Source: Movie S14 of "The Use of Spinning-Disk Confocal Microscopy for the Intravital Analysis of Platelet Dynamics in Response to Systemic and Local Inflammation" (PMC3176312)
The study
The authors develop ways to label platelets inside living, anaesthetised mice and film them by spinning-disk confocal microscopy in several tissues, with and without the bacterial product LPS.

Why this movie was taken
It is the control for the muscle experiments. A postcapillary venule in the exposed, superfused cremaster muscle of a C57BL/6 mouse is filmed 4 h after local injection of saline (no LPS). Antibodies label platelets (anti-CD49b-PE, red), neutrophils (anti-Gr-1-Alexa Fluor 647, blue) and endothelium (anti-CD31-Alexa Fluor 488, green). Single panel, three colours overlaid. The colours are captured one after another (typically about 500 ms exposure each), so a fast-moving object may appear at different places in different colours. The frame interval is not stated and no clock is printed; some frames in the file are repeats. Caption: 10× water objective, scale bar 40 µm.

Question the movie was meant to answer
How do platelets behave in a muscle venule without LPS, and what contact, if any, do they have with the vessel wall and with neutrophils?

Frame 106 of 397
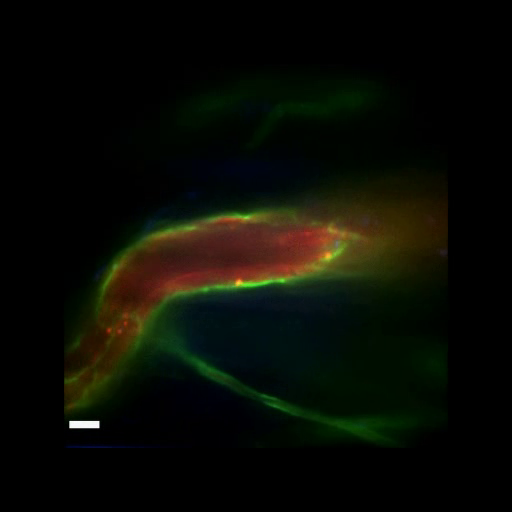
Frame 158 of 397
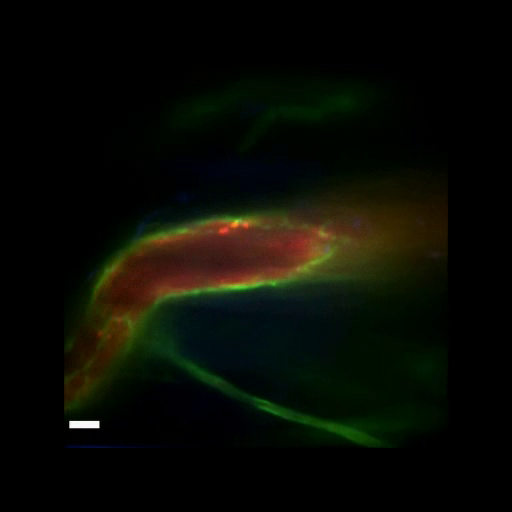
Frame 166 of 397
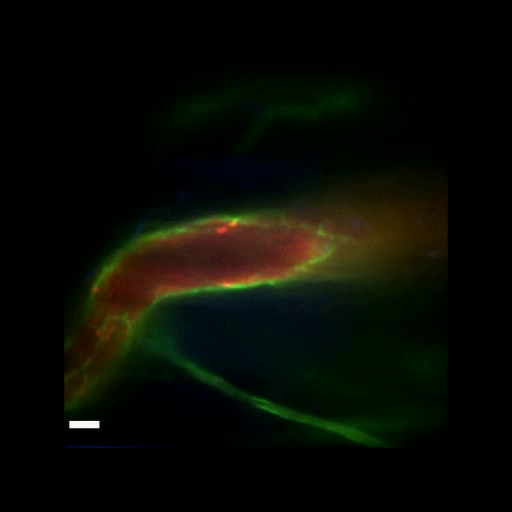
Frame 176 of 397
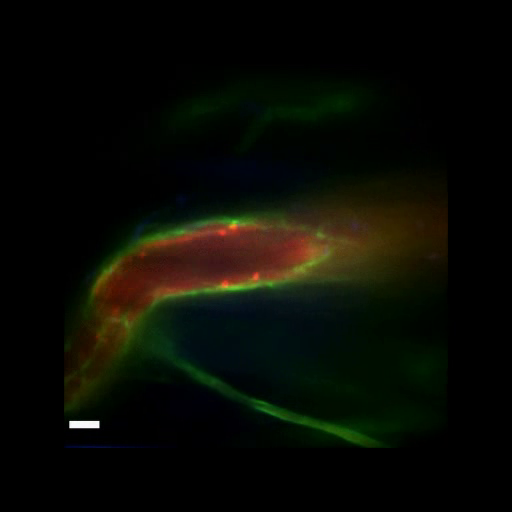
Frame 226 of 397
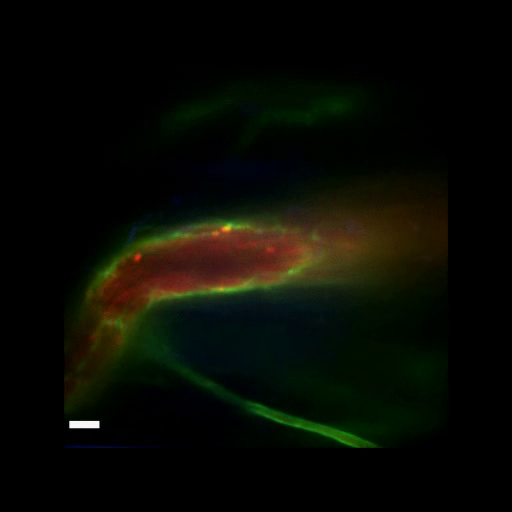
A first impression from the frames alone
Platelets reoccupy evenly spaced slots about 15 µm apart, not one random sticky patch. Seen: CD49b spots at the notch fall at similar offsets from the persistent wall spot. One slot lies about 14-15 µm toward the bend (79, 136-181, 192, 214-226, 316, 368-395) and one about 15 µm toward the far end (158, 192). Occupants leave and the same offsets refill. At 158 and 192 the spots form a row roughly along the flow. The pair before the bend (293-305) is also about 14 µm apart. Spacings are by-eye estimates. Established: platelets can bind in rows along von Willebrand factor strings anchored to endothelium, and can bind at cell borders. Inference: fixed binding points along one endothelial cell or string would explain refilling better than platelet-on-platelet growth, which should place spots in contact, about one platelet width apart.

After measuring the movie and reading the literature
Platelets revisit one wall spot; slots unproven
In one uninflamed mouse muscle venule, platelet-labelled spots appeared at least three times at nearly the same place on the vessel wall, about 16 µm downstream of another wall-bound spot, but this is one place in one vessel and the movie does not show evenly spaced landing slots.

What fails comes first. The reader proposed that platelets refill evenly spaced slots on the outer wall of a saline-treated muscle venule. The even spacing is not supported. The comparison pair at the bend changed from 21 to 13 µm between successive exposures. Red signal also sat only 7.4 µm from the wall spot. The upstream slot was filled twice within seven exposures, and its matching distance is one coincidence expected about one time in four to six. In the LPS movie, pair spacings are flat from 12 µm upward.

What survives is smaller. I followed the CD31 wall through about 66 distinct exposures and measured each red spot relative to it. One position, mostly 15-18 µm downstream of the wall platelet, was occupied repeatedly. A strict count gives 3 occupations, hence 2 refills; looser settings give 4 to 8, partly inflated by spots crossing window edges. One of the three began with a passing streak. The upstream slot scores 2 on the same strict count, so the downstream point is not clearly busier. Beyond 15 px from the notch spot the strict count is 0 or 1.

Focus is not the whole story: the slot was empty in 30 exposures, and the wall platelet beside it was bright in 22 of them. In the other 8 it was dim too, so some short gaps may be focus or blinking. The last occupant remained after that wall platelet had gone.

The argument against platelet-on-platelet growth is weaker than stated. Each spot is about 8 µm wide here, so touching platelets would merge and the predicted spacing could not be seen. A gap of 15 µm still argues against direct contact at this slot.

Chance is not excluded. Generous event counts look unlikely if landings spread over 20 px each side (p 0.03-0.004) but unremarkable in a 13 px patch (0.2-0.04), and events were grouped after the fact. At other S14 wall sites, re-use was no commoner than nearby (3 of 15 against 12 of 48).

The best reading is a small favoured stretch of wall where platelets touch down and release. That is seen at 1 site in 1 vessel. Its cause is untested: von Willebrand factor, cell borders and local flow were not labelled or mapped, and successive occupants cannot be proved to be different platelets.

The source paper reports touch-down and release, and Fig 6A marks a wall platelet here. Platelet rows on von Willebrand factor strings in chemically stimulated mouse venules are known. Only the re-use of this one point is left as new, and it is a lead.

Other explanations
1. Random landings within a small sticky patch, no fixed point (about 20%, the reader's null). Not excluded; strict counts of 3 downstream and 2 upstream fit it.

2. Binding points along a VWF string or endothelial border (cause overlapping the best explanation; about 10% for a string). For: a row at 182-199 roughly along the flow. Against: the downstream spot lies 5-7 px to the lumen side of the other two and later moves wallward; no row persists. VWF is unlabelled.

3. Platelet-on-platelet growth (about 5% for this slot). The reader rejected it because spots were not in contact, but spots have a FWHM of about 5.5-6 px, 8 µm, so touching platelets merge and the movie cannot show the predicted spacing. No pair under 9 px passed my pair detector in any movie, partly a detector limit. A gap of 15 µm still disfavours direct contact here.

4. One platelet moving in and out of focus or blinking (about 5% for the long gaps, higher for short ones). Slot and wall spot dim together at 98-109, and the wall spot was dim in 8 of 30 empty exposures; it was bright in 22 of 30.

5. Codec, overlay or repeated-frame artefact: rejected; the signals span many independent exposures with little green signal at the slot.

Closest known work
Nearest: PMC3176312 (source, opened): same movie, touch-down and release, a marked wall platelet. Left as new: only that one wall point was occupied at least 3 times.

PMC4876317 (opened at passages): platelet-decorated VWF strings in FeCl3-treated mouse mesenteric venules, platelets per string counted. Same: platelets in rows on venules. Differs: chemical stimulus; no refilling or fixed spacing in the passages read.

PMC8652131 (opened at passages): VWF strings recruit platelets on histamine-stimulated cultured endothelium; fixed images in vitro.

PMC13385270 (opened at passages): platelets leave integrin-rich tethers on endothelium while the body detaches, a possible footprint; seen in inflamed lung, and refilling was not found in the passages read.

PMC3612042 (opened at passages): anchored VWF strings on cultured endothelium, studied for complement.

PMC10174463 (opened, abstract passage only): unstimulated platelets gather by GPIb-VWF at valve leaflet tips in a chip.

PMC8437435 (search opening only): junctional hotspots for leukocytes, not platelets.

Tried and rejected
Even spacing: S14 pair distances do cluster at 9-15 px (11 and 7 counts in two 3-px bins), but these are mostly the same few pairs counted again, just above the detector floor of about 9 px.

Small-window recurrence map: gave up to 6 strict re-entries at dx -9, but a centred window gave 3; the excess is the spot drifting across window edges. Counts of 5-8 at dx +/-3 in a check are the same edge effect from the wall spot, so the -9 counts are inflated too.

General reoccupation count: 12/36 with control shifts 0-2 vanished in S14 with on/off hysteresis.

S12 repeat: threshold flicker.

Global drift correction was replaced by local registration because the vessel deforms and dims late.

